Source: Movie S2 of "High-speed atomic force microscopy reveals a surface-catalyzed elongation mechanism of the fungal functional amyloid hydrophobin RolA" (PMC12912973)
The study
The authors use high-speed atomic force microscopy (HS-AFM) to follow, one fibril at a time, how purified wild-type RolA, a class I hydrophobin from the filamentous fungus Aspergillus oryzae, assembles into amyloid-like fibrils called rodlets. No cells are present.

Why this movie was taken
It is a close-up of rodlet behaviour over time. A few rodlets made at an air-water interface were transferred to a hydrophobic silicon substrate, which was then covered with RolA solution (7.35 µM, pH 5.0, 23 °C) and scanned in tapping mode. There is no fluorescent marker: the image is surface topography, and in the usual AFM colour scale brighter means higher. Single panel, an enlarged crop from a 2 × 2 µm scan. One frame every 12.75 s; the printed clock runs from 0 to 816 s (playback ×50). Scale bar 82.4 nm. The paper does not say whether the rodlets in this crop were transferred or formed during imaging.

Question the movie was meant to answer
How, if at all, do the length and the ends of an individual rodlet change over time in RolA solution?

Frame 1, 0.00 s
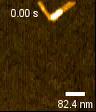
RolA is a small, secreted, amphipathic protein held together by four disulfide bonds, as in other hydrophobins. In the fungus, class I hydrophobins coat aerial hyphae and spores, making them water-repellent. Soluble molecules collect at a hydrophobic-hydrophilic boundary, change conformation and stack through β-sheets into rodlets, which are amyloid-like and very stable in other class I hydrophobins. Here the boundary is hydrophobic silicon under RolA solution, so a rodlet's ends are exposed to a supply of fresh subunits. The experiment asks whether each end gains protein, loses it or stays put, and whether the two ends behave alike, since stacked asymmetric subunits could make a rodlet polar.

At the start, two straight rodlet segments meet in a V, one arm about 80 nm and the other about 120 nm within the crop; their far ends lie so close to its border that true lengths are uncertain. The sharp corner suggests two stiff rodlets touching, though one kinked rodlet is possible. About 55 nm of the longer arm, beside the junction, stands higher, probably because a second rodlet or extra protein lies on it. The remaining surface carries no resolved rodlet; a thin layer of adsorbed RolA could still be there, unresolved, so new rodlets or extensions should stand out clearly.

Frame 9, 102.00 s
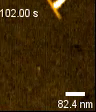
The thinner rodlet is elongating from its end at the junction, probably as RolA from solution or the surface docks there, refolds and extends the β-sheet stack. Its tip still sat at the corner at 25.5 s, then projected about 15 nm beyond the neighbouring rodlet at 38 s and 25 nm at 51 s, roughly 1 nm/s. It has since gained only a few nanometres, within measurement error, so growth nearly paused. Such a burst and pause could mean that the tip alternates between receptive and stalled states, or that local supply varies.

The new part continues the old axis, as expected if the tip templates each addition, and makes two touching rodlets much likelier than one kinked rodlet. The thicker rodlet's end does not advance at the junction, perhaps blocked by its neighbour. Drift has taken both outer ends out of this crop, but the whole-field recording of the same scan shows them: the thin rodlet's other end stays put, so its tip truly elongates rather than slides, and the thicker rodlet grows about 80 nm at its outer end. RolA is thus available even while the tip pauses.

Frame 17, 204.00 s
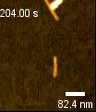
A new rodlet has nucleated on the bare surface, about 150 nm from the old rodlet's tip, and is growing. A speck at this site persists from 115 to 153 s, still no more than about 30 nm across but rising in apparent height, then becomes a rod of about 42 nm at 166 s, 75 nm at 191 s and 79 nm now. The lag probably reflects adsorbed RolA rearranging into a templating nucleus, though a small seed could have landed from solution. A speck elsewhere, seen at 102 s, is gone by the next scan, so it was either an unstable cluster or a passing particle.

Both ends may advance at first, but after 166 s the end nearer the old rodlets stays put while the far end gains about 35 nm by 191 s, 1.4 nm/s, then slows. With both ends in view, this is true elongation, and it suggests polarity, although one end could merely be paused. The old tip, which crept perhaps 10 nm earlier in this interval, is stalled during this burst, making general RolA shortage an unlikely cause and favouring a change at the tip itself.

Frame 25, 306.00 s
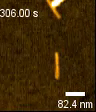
The new rodlet keeps elongating, but in steps separated by pauses, as the older tip did. It stays near 80 nm until 217 s, reaches about 85 nm by 230-242 s and holds there to 268 s. It then jumps to about 103 nm by 293 s and stops again. Using the older junction to correct for drift, most of the later gain, about 14 of 17 nm within 26 s, is at the far end.

The earlier small step appears to come from the near end, as the gap to the old tip narrows by about 7 nm while the far end holds still. It is close to measurement error, but suggests that both ends can add RolA and that polarity, if real, means unequal growth rather than one dead end. The old tip gains 3 nm at most. In the whole-field recording, however, that rodlet's opposite end, idle until 255 s, has begun to grow and gains about 35 nm, so its two ends also act separately.

The pauses probably reflect a misdocked or incompletely refolded subunit capping an end until it rearranges or leaves. No end shows sustained loss, so subunits seem firmly held. A faint notch midway appears only now, too briefly to call a break.

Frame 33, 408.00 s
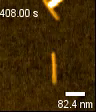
The newer rodlet keeps adding RolA, now in smaller increments: about 103 nm long at 306 s, it reaches roughly 115 nm by 344 s and 120 nm by 370 s, then gains almost nothing to 408 s. The average while it grows, about 0.3 nm/s, is well below its earlier bursts. Probably productive docking is interrupted more often, with some stalls too short to resolve at 12.75 s per frame.

Measured against the old junction, the far end accounts for most of the gain, about 15 nm, while the near end advances 5 nm at most, close to error. That repeated bias could reflect polarity: asymmetric RolA subunits would present different faces at the two ends, one templating refolding better. The older thin rodlet argues for caution: its tip at the junction grew first, yet the whole-field recording shows its opposite end gaining about 85 nm in this interval, so the leading end can swap.

The midway notch is gone while the rodlet stays continuous, so it was not a break. The old tip remains essentially stalled, gaining 5 nm at most, and no end shortens, consistent with firmly held subunits.

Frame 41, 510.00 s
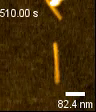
The newer rodlet is now growing from the other end. It lengthens from about 120 nm to 159 nm, and measured against the old junction nearly all of the gain, about 35 nm, is at the end facing the old rodlets. The far end, which led earlier, moves 5 nm at most, within error. Because that end stays put, this is addition of RolA rather than sliding.

Growth is uneven: slow until 446 s, about 10 nm by 459 s, then smaller gains, with another clear advance by 510 s. While one end grows the other stalls, so soluble RolA is evidently available, and each end probably switches independently between a receptive and a blocked state.

The earlier far-end bias was therefore probably in large part a long pause at the near end, so the case for fixed polarity is weak. Differences in pause frequency between ends remain possible. The old tip creeps forward about 8 nm, and no end shortens.

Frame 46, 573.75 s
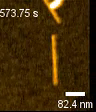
The newer rodlet is in its longest sustained run of growth so far, still from the end facing the old rodlets. It lengthens from about 159 to 196 nm, and the gap to the old tip nearly halves, from about 95 to 55 nm. This end adds about 10 nm, then 6-7 nm in each of the next two scans, about 10 nm again by 561 s, then slows to about 5 nm in the last scan. The average is about 0.6 nm/s, twice that of its slower phases.

The far end shows no resolvable growth, so its stall continues from the previous interval while its opposite end keeps finding RolA. That strengthens the idea that each end controls its own receptivity, probably by whether the last subunit has refolded into a usable template. Which end dominates has therefore swapped, though unequal ends remain possible.

The old tip stays almost stalled, even as the growing end approaches, and no end clearly loses protein.

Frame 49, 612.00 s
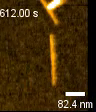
The newer rodlet has paused after its long run: its length stays near 196 nm through 599 s and is about 198 nm at 612 s. Any late gain, no more than about 5 nm, would be at the end facing the old rodlets, but it is close to measurement error. The far end remains stalled, as does the old tip once shared drift is subtracted.

The recently active end stopped with roughly 50 nm still separating it from the old tip, so direct collision did not halt it. More likely its last subunit docked or refolded badly and now caps the template. With all three tracked ends nearly idle together, a brief local shortage of RolA is also possible, but ends that pause often and independently will sometimes pause at once.

Neither rodlet shortens during the pause, so stalled ends appear to hold their subunits rather than exchange them measurably with the solution.

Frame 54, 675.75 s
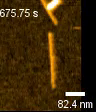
The newer rodlet has resumed adding RolA, mainly at its far end. Its pause continues to about 650 s at roughly 200 nm, then it reaches about 206 nm by 663 s and 220 nm by 676 s. Measured against the old junction, the end facing the old rodlets advances only about 5 nm, close to error, whereas the far end gains about 12 nm in the last scan.

That far-end step must persist to be secure, but it suggests that a stall of nearly five minutes was reversible. Probably a misfolded cap rearranged or left, exposing a usable template again, so neither end is permanently dead. The old tip stays stalled, so a rise in RolA, if there was one, did not release every end.

A short bar, about 30 nm, appears on bare surface at the scan edge in this scan only. It lies along the scan lines and is only a few lines high, so it is more likely a passing particle or scan streak than a new rodlet.

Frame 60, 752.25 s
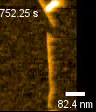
The newer rodlet's far end has broken out of its nearly five-minute stall and is growing again, but along a new axis. It gains about 25 nm by 689 s and then a further 45 nm or so in uneven steps, taking the rodlet from about 220 to nearly 300 nm. The end facing the old rodlets adds about 5 nm at most, and the old tip stays stalled. The lead has thus swapped back, and the small far-end step seen earlier was real.

The new segment bends about 10-15° from the old axis, close to where growth had stalled. Probably a misaligned subunit or cluster that capped the end became the template for what followed; a second short rodlet joining end to end could also explain the abrupt first gain. Later growth keeps the new direction, as templating predicts.

Another rodlet now lies across this end's path: its edge shows along the crop border from about 689 s, and the whole-field recording shows it growing past there. By 752 s the far end has closed to within a few nanometres of it. The short bar at the scan edge is gone by 689 s, so it was not a stable rodlet. Fuzziness along one side is probably poor probe tracking, not sideways growth.

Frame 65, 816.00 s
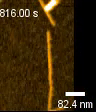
The newer rodlet's far end has run into another rodlet and stopped there. A resolved gap still separated them at 739 s; it has closed to the limit of resolution by 778 s, and the end then holds its place, leaving the rodlet about 300 nm long. The obstacle lies along the crop border, and in the whole-field recording it crosses the path of the growing end. Contact probably blocks access to this end, though an ordinary pause at the same moment cannot be excluded. The end facing the old rodlets gains at most about 5 nm, near measurement error, so net growth has almost ceased.

The side fuzziness vanishes from both rodlets at once at 778 s, confirming poor probe tracking. The sharper view shows a continuous rodlet across the bend, which is about 10°; such a small misalignment could be built into the stack as growth resumed, though end-to-end joining remains possible.

The old tip is stalled. Over the movie, RolA rodlets lengthened in bursts and reversible pauses at either end, with no sustained shortening. Probably each end's templating state sets the rhythm; fixed polarity is not established.

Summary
RolA is an amphipathic protein that gathers at hydrophobic surfaces and, as known for class I hydrophobins, refolds and stacks through β-sheets into rodlets. Here, on silicon under RolA solution, two touching rodlets are present at the start. The thinner one's tip passes the junction and projects about 25 nm by 51 s, then creeps to about 50 nm by 510 s and nearly stops.

A speck on bare surface, visible from 115 s, becomes a rod by 166 s. This rodlet lengthens in bursts and pauses to 103 nm at 306 s, 159 nm at 510 s, 220 nm at 676 s and about 300 nm at the end. The far end leads until about 370 s, and the end facing the old rodlets leads until about 575 s. After both pause, the far end leads again from 676 s, along a slightly bent axis, until it meets another rodlet by about 765-778 s and stops. Probably each end switches between a usable template and a blocked state.

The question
An individual RolA rodlet lengthens at its ends, in bursts and pauses, without sustained shortening. For the newer rodlet the movie shows this clearly, because both ends stay in view and the old junction corrects for drift. Frames from 408 to 574 s show growth at the end facing the old rodlets; those from 166 to 306 s and 676 to 752 s show it at the far end. After 306 s each end gains roughly 100 nm. Lengths here are calibrated on the square 2 µm field, because this crop is stretched by about 7% along the newer rodlet.

Whether ends differ intrinsically is only partly answered. In the whole-field recording the older thin rodlet behaves alike: its tip grows first while the other end is idle, then that other end gains about 140 nm between 255 and 421 s while the tip nearly stalls. Two rodlets that swap their leading end argue against one permanently dead end, but cannot exclude unequal average rates. The mechanism of pausing is not shown.

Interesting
1. The ends pause independently. The far end stalled for nearly five minutes while the other grew for much of that time, so general RolA shortage is unlikely. I am confident of the pattern in this rodlet, but not that a misfolded subunit caps the end. Pause durations from many rodlets at several RolA concentrations, with faster scanning, would separate capping from supply.

2. The rodlet bends by about 10° close to where the far end had stalled, and growth there stops when it meets another rodlet. The stalled subunit may have templated a new axis, or a short rodlet may have joined; contact probably blocks the end. Confidence in the bend and the contact is fairly high, in their causes low. Faster imaging of restarts, and counting whether bends coincide with pauses and contacts with permanent arrest, would help.

3. One speck persisted for about 40 s, gaining apparent height, before elongating, while another was gone after one scan. This could mean that surface clusters must rearrange into a nucleus, but a landed seed is possible; confidence is low. Comparing filtered, seed-free RolA with deliberately seeded solution would test it.

